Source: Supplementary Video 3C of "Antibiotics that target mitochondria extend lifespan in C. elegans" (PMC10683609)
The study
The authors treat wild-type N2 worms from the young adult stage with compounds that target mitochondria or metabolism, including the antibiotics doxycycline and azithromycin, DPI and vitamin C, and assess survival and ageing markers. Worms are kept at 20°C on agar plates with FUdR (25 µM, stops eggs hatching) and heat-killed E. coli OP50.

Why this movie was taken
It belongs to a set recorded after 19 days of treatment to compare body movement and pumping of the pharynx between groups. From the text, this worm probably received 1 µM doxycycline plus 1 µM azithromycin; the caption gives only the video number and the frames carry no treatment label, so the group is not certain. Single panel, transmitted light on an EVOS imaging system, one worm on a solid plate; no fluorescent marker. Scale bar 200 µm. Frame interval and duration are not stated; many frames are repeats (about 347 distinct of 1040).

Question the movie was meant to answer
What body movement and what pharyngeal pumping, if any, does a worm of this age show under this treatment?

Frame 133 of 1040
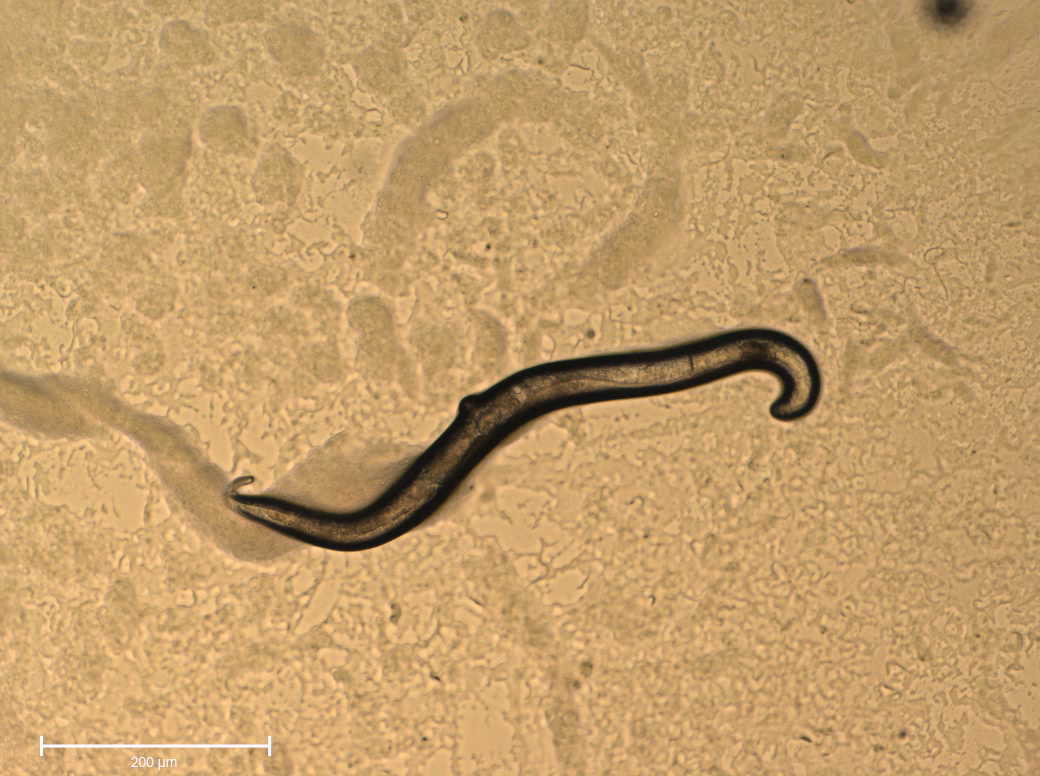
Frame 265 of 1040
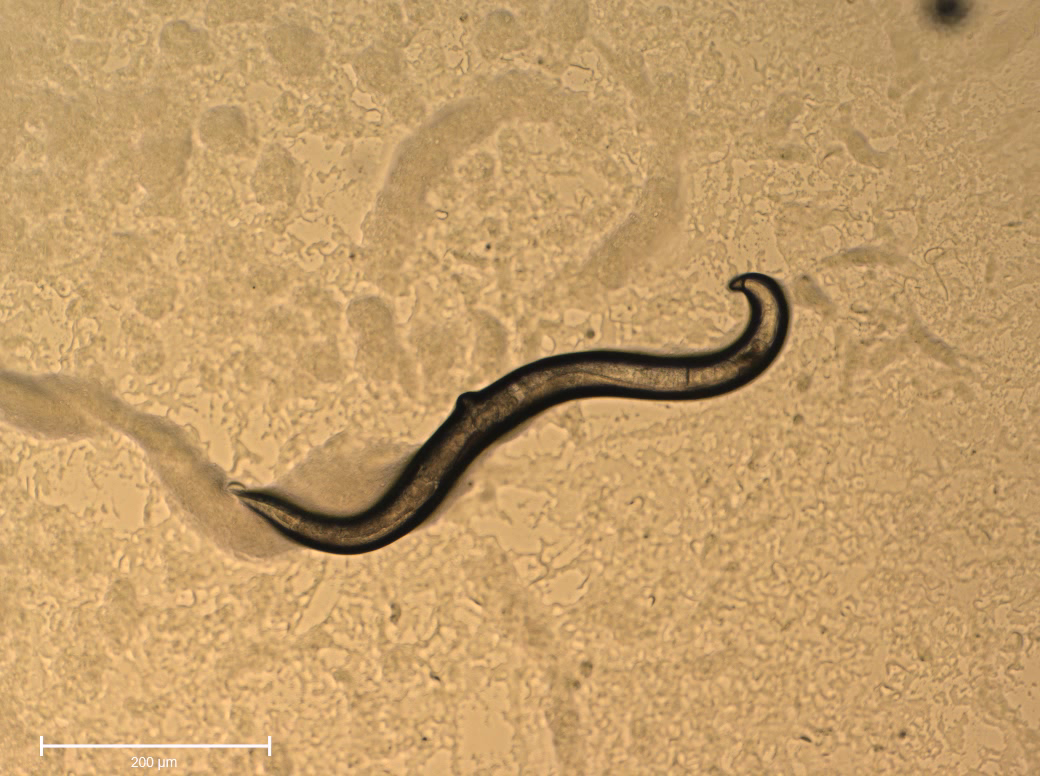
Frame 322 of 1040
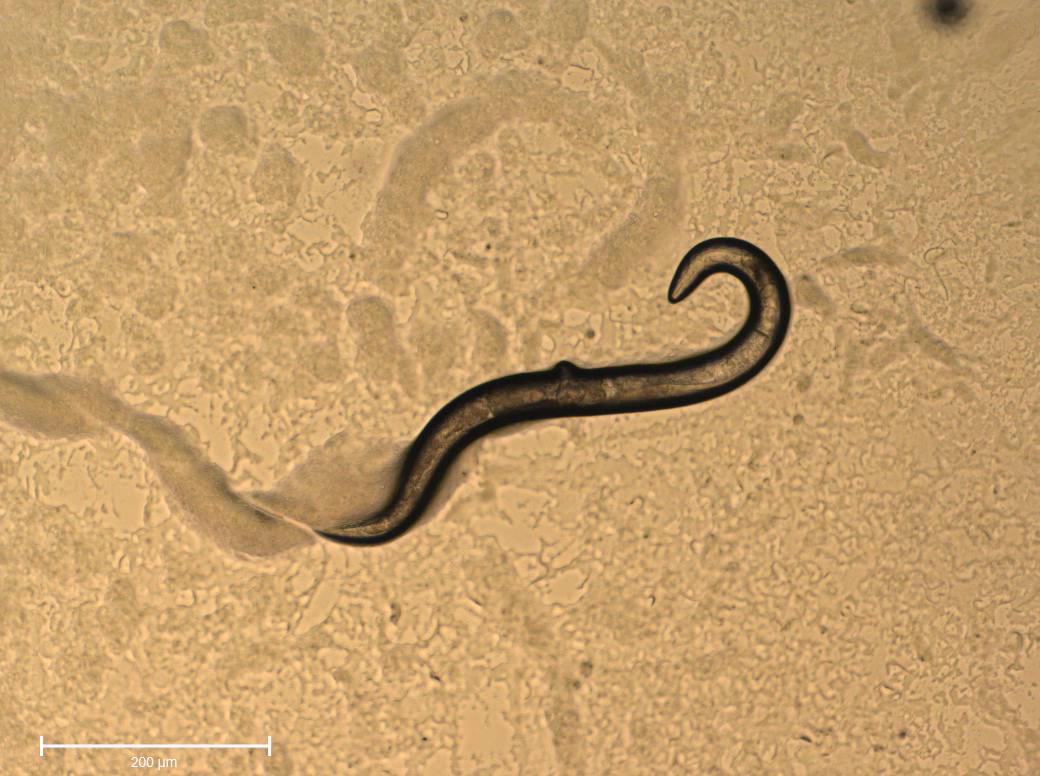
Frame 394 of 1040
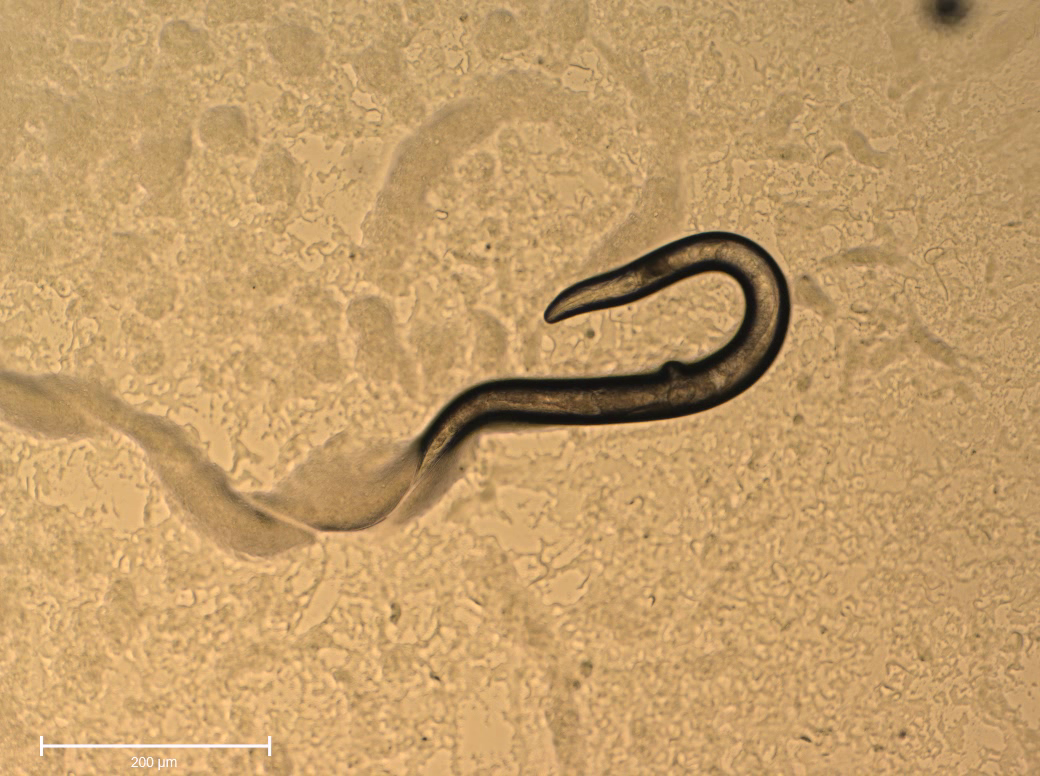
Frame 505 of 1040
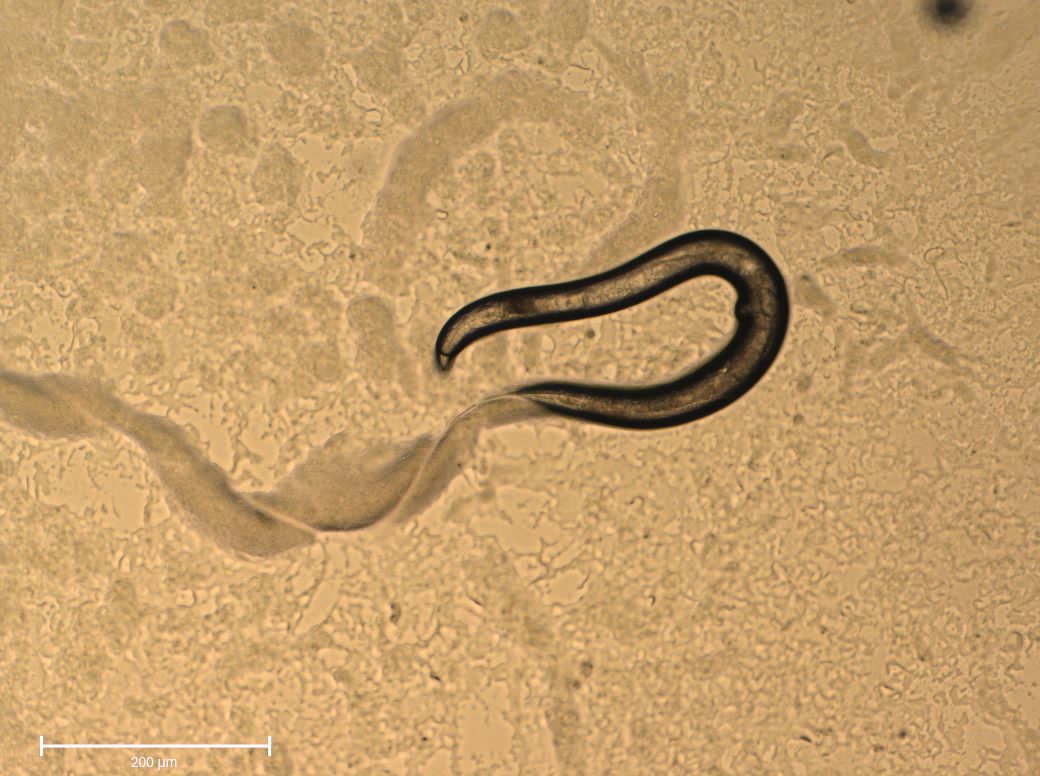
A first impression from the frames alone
An old worm runs a reversal, deep ventral turn and forward run in order, resembling an escape or pirouette programme. Seen: a small tailward slip (about 20 µm, about frames 155-221) is followed by a ventral head hook at frame 265, then forward crawling through a deep ventral bend that nearly reverses heading by frame 505. Established: C. elegans often couples a reversal to a sharp, ventrally biased omega turn before going forward, and this uses head neurons separate from the crawling wave generator. Inference: the movie may show that linked sequence still intact at this age, with the reversal very small and the turn made as an open U. This would also explain the ventral steering bias that the notes treated as unexplained. The slip is small and could partly be a passive push from the straightening head, and only one sequence was seen.

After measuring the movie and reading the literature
Old worm slips back, turns ventrally, crawls on
One old worm slipped backward by about 3% of its length, bent deeply to its belly side and crawled off in nearly the opposite direction, but two of its three belly-side bends came during forward crawling with no backward step, so the slip need not have caused the turn.

What could not be tested comes first: one slip in one worm cannot show that reversals make turns likelier at this age, the slip could not be proved active, and no neurons were imaged.

The worm, probably a doxycycline-azithromycin animal at about 19 days, begins stalled while its head curls dorsally. From about frame 137 the trunk slides tailward. Tracked separately, the vulva and septum retreat about 22-23 µm by frame 235 and the tail base about 15 µm; the background moves 0.0 µm. This is 3-4% of body length. Meanwhile the dorsal head bend weakens and shifts noseward, with a ventral bend growing behind it. Forward motion starts at about frame 245. The head bends to the vulval side (33/mm at frame 289), the bend travels tailward, and heading changes by 165-190°. The first reader's observation stands.

The interpretation stands only in part. The noseward shift and a slide reaching the tail favour a weak active reversal (about 60%). Against this, no wave enters from the tail, slip and uncurling begin and end nearly together, and the tail moves less than the vulva, so a passive push remains possible (about 35%).

The movie holds three ventral head bends, and two of the three had no reversal before them. The second (26/mm, frame 561) came at a steady forward speed with the tail advancing throughout and turned the worm a further ~95°; the third (17/mm, frame 869) also came during forward crawling. The speed measure catches only part of the known slip, so a very small slip is excluded chiefly by the steady advance. The reversal therefore does not explain the ventral bias. 'Escape' has no support, as no stimulus is visible.

Two of five other movies contain three reversals of 70-85 µm. With this slip, four of four backward movements preceded a vulval-side bend, but only two of four a deep one, and the side in 1C is uncertain. 2C also has one deep ventral coil with no reversal seen. 3A, 3B and 3D show no travel. The order fits both a linked programme and a general ventral bias.

The source paper reports only body movement and slight pumping for these videos; Figure 4 is survival and the supplementary legends are lipofuscin. Reversal followed by ventral turn is classical, with turn chance rising with reversal length (PMC3614513), and turns after reversals are known to be reduced in day-9 worms (PMC13552477). What is left is one older example of known behaviour.

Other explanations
1. Passive push (~35%): the uncurling head shoves the trunk back. For: slip and uncurling start within about 4-10 frames of each other (~137-149) and stop together (~225-235); the earlier ~6 µm creep also came with head bending; no tail-born wave; the tail moved less than the vulva. Against: orderly noseward shift of the bend; sliding reaches the tail.
2. Reversal-omega programme causing the turn (~20%, overlaps the active reading). For: right order, ventral side, ~165-190° reorientation, 4 of 4 backward movements followed by a vulval-side bend. Against: very small slip, open U, 2 of 3 ventral bends in this worm without reversal.
3. Drift, splice or tracking error (<2%): background 0.0 µm, landmarks agree in direction.
4. The reversal programme explains the worm's ventral bias (<10%): the bias continues over two later bends made in forward crawling.

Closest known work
PMC13552477 (opened, keyword passages; Biol Open 2026): nearest. 16 young and 16 day-9 worms: backward frequency and total duration similar, turns after reversals significantly reduced with age; backward-turn events scored in both. Same: backward-then-turn in old worms. Different: day 9, no antibiotics; omega and delta subtypes left open. What remains new here is one example at about day 19, which is not a finding.
PMC3614513 (opened): escape = reversal then deep ventral head bend; turn chance rises with reversal length, short reversals give shallow bends. Different: touch-evoked; this worm's tiny slip with a large turn is off that trend.
PMC5030097 (opened): ventrally biased deep turns in escape and spontaneous crawling. Different: not on ageing.
PMC5965667 (opened): reversal length control; passages do not treat turn coupling in age.
PMC7338056, PMC11326294, PMC4653917 (abstracts only): reversal-turn-forward sequences and circuits; abstracts do not mention ageing.

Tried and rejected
Head-anchored speed for the slip: gave mixed signs during the known slip, so landmark tracking was used. Bulb tracking: slipped to the nose, discarded. Curvature within 20 µm of the nose and the frame 253 centreline: not used. Onset lag as a test of active or passive slip: too close to decide. Real-time speeds: not given, frame interval unknown.

